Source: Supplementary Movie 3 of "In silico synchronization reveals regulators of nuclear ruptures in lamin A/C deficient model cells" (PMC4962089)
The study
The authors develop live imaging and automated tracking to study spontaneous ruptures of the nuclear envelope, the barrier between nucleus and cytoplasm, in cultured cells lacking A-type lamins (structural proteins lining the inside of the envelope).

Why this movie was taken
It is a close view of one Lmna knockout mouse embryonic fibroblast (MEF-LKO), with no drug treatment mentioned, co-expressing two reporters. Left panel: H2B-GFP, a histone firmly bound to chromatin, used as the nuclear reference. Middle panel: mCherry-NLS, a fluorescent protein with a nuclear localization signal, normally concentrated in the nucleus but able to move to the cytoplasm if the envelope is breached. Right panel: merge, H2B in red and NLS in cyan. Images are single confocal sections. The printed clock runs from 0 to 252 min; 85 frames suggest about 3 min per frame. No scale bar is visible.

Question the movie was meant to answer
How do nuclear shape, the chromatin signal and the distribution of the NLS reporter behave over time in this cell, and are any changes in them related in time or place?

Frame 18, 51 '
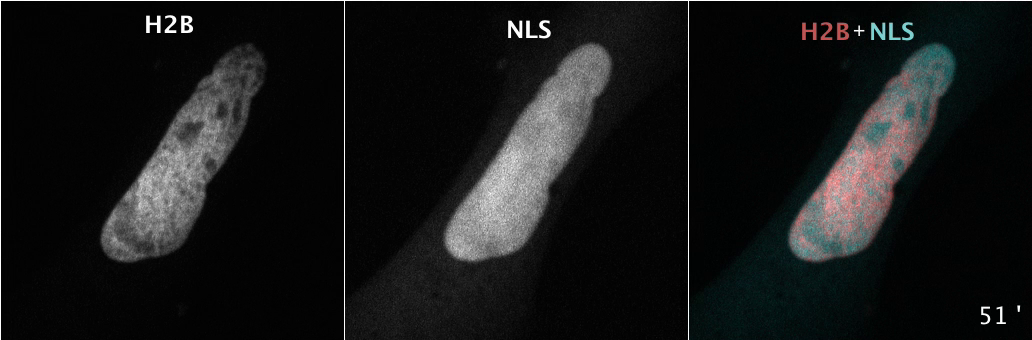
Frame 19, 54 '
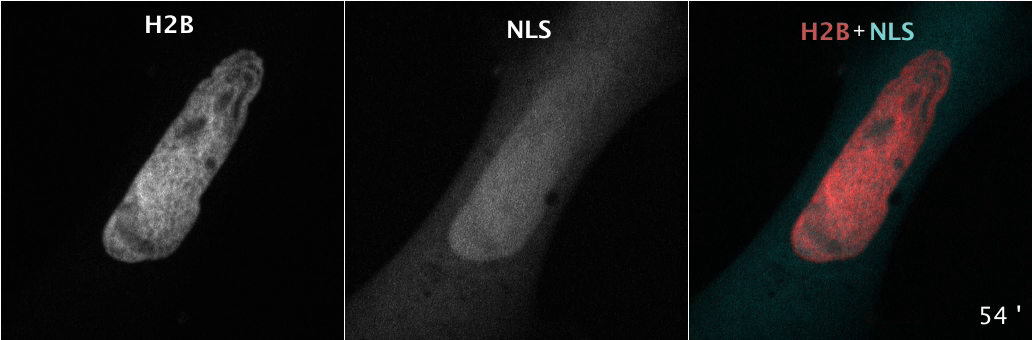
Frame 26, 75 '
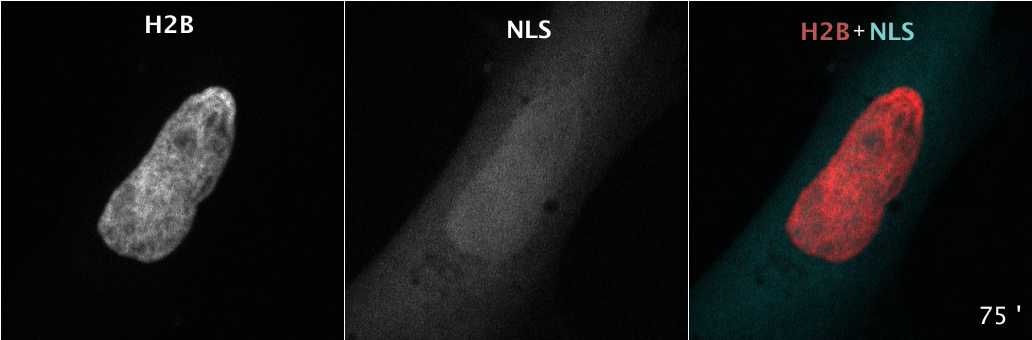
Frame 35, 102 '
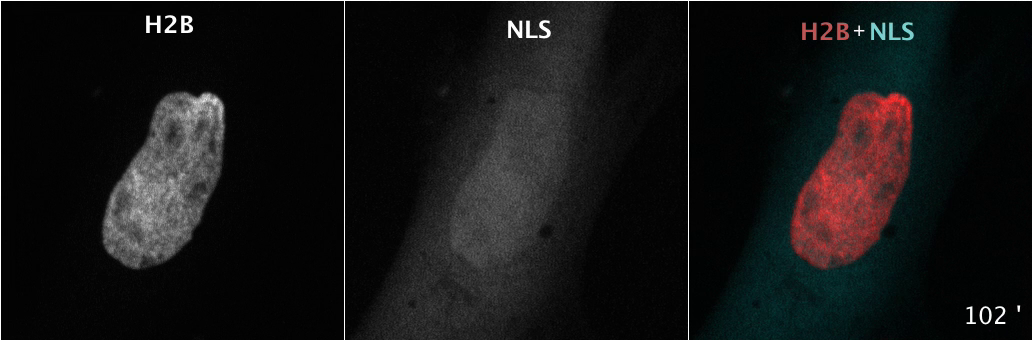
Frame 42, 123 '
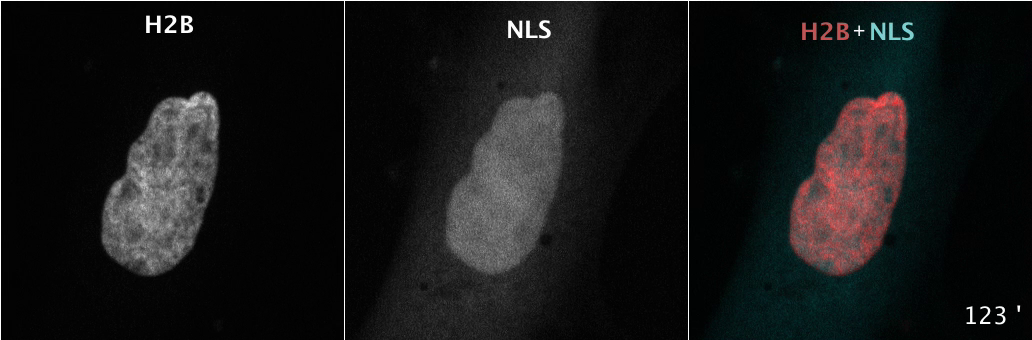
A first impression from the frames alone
The nuclear barrier flickers: several refill-and-drain cycles precede one lasting recovery. Seen: after the first rupture, nuclear mCherry-NLS partly recovers and is lost again, with drops at about 66, 72, 84, 93 and 102 min. H2B makes no matching jumps, and recovery then proceeds without relapse. Gaps between drops are about 6, 12, 9 and 9 min, and the gains at 90 and 99 are larger than the gain at 81. Known: import refills slowly, while a hole drains quickly. Inference: the seal may be a relaxation cycle in which import restores nuclear pressure, a weak plug reopens, pressure falls and resealing restarts until the plug is strong enough. Independent random reopenings, or a constant hole with varying import, are alternatives. The drop at 84 is weak, and five events cannot establish a rhythm.

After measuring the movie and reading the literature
Torn nucleus refills and leaks five times
In one cell lacking A-type lamins, the torn nucleus partly refilled and then abruptly leaked five times over about 45 minutes before recovering, a pattern not seen in nine other recoveries that could be judged.

The decisive tests of mechanism (a marker of the hole, faster volume imaging, altered force) cannot be run on these files, and the pattern was not found in 9 of 9 other judged recoveries. What follows concerns one cell.

When the envelope of this Lmna-knockout nucleus tears at 54 min, nuclear mCherry-NLS falls from 147 to 62 grey levels in two frames. Over the next 45 minutes the reporter climbs and is abruptly lost five times, at 66, 72, 84, 93 and 102 min, by 8-17% each. The drops are visible by eye. Elsewhere the NLS/H2B ratio varies by 1-3% per frame, and from frame 40 no fall exceeds 6.5%.

These are real leaks. H2B does not fall at any of the five, and cytoplasm beside the nucleus brightens at all five (permutation p = 0.0009). H2B rises 6% at 66 min, so focus or compaction inflates that ratio drop, but raw NLS still falls 8%. Loss is even along the nucleus, so the claim that the old bulge end is most affected fails.

Open-close behaviour is the best reading. Each drop ends near one floor (61-64) and several rises are as fast as the early final recovery. Refilling is uneven, however: between 72 and 81 min it is slow, and the final recovery also pauses at 114-126 min. Partial leakage, or a leaky hole with pulsed import, is therefore not excluded. Nor is a second rupture site.

The proposed pressure cycle is unsupported. The first rupture shrank nuclear area by about 9%, but the five drops changed it by only -0.8 to +1.5%, and the nucleus grew while leaking. Spacing cannot be told from random failure (15-32% of simulated series are as regular). The failure rate does fall: five in about 15 frames, then none in 50. A maturing seal or a falling load would both do this.

Movie S1 gives 0 of 3 relapsing recoveries and S2 0 of 6 clean ones; one noisy S2 track without H2B is undecidable. S4 shows no sawtooth.

The source paper uses this cell for deformation and chromatin condensation (Fig 3). Its Discussion suggests 'weak, sub-threshold' ruptures in slow recoveries; by my ratio four of five drops fall below its 20% threshold and one is borderline. The nearest result opened, PMC9458464, finds more re-rupture within 90 min when A-type lamins fail to reach the rupture. What is left as new is a minute-scale time course of five small leaks within one recovery: a new case of a known kind.

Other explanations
1. Random reopenings with declining probability: favoured over a timer. Gaps of 6, 12, 9, 9 min are matched by a memoryless process with the sampling limit in 15-32% of simulations.
2. New ruptures at other sites rather than one site reopening: not excluded; loss is uniform within one frame. About 15-20%.
3. Constant or partly open hole with varying import: for it, uneven refilling (72-81 min) and 3-min sampling; against it, 8-17% losses within one frame to one floor and two-frame rises followed by one-frame falls (87-90 then 93; 96-99 then 102). About 15%.
4. Focus, z-tilt or gain as the whole cause: H2B does not fall and cytoplasm rises at 5 of 5. Below 5%; a minor contribution at 66 min is likely.
5. Segmentation error: drops are visible by eye and in all fifths of the nucleus. Below 2%.
6. Repeated frames: smallest frame-to-frame difference 2.9 grey levels. Excluded.

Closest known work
Nearest: PMC9458464 (opened). Progeria cells with BAF A12T fail to bring A-type lamins to ruptures and are more likely to re-rupture within 90 min although repair speed is normal (significant versus control in one of two patient lines). Same: weak envelope after repair where A-type lamins are missing. Differs: events are losses >30%, patient fibroblasts, and the passages read give no series of small leaks inside one recovery.
PMC4962089 (source, opened): proposes sub-threshold ruptures in slow recovery.
PMC7529418 (opened by keyword): repeated rupture-repair in lamin B1-deficient neurons, mean duration 2.9 h.
PMC11329780 (opened by keyword): incomplete repair, several ruptures at different aggregates.
PMC8657813, PMC11445188, PMC12669966 (opened by keyword): no passage on re-rupture matched.
PMC13761373: opening of abstract only, multiple ruptures at blebs.
De Vos 2011 and Vargas 2012 not opened.
Left as new: only a minute-scale time course of five small leaks in one recovery of one cell.

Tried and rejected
Rhythm: not distinguishable from random. Pressure release: no nuclear shrinkage at the drops. Bulge-end preference: loss uniform. Growing peaks (68.6, 72.0, 70.1, 73.9, 73.7): too few to call. General feature of slow recovery: not repeated in 0 of 9 others. Focus as sole cause: rejected by non-falling H2B and rising cytoplasm. A rise at the upper pole at 48-51 min, before rupture, was put down to the H2B-poor, NLS-filled bulge lying outside the mask (inference). Near-flat runs after each marked rupture in S1 were taken as a display pause and excluded (inference). S2 track 7 also has many falls of 10-24% with no clear rupture and no H2B; it was not scored, and shows that NLS-only traces can fall for other reasons.

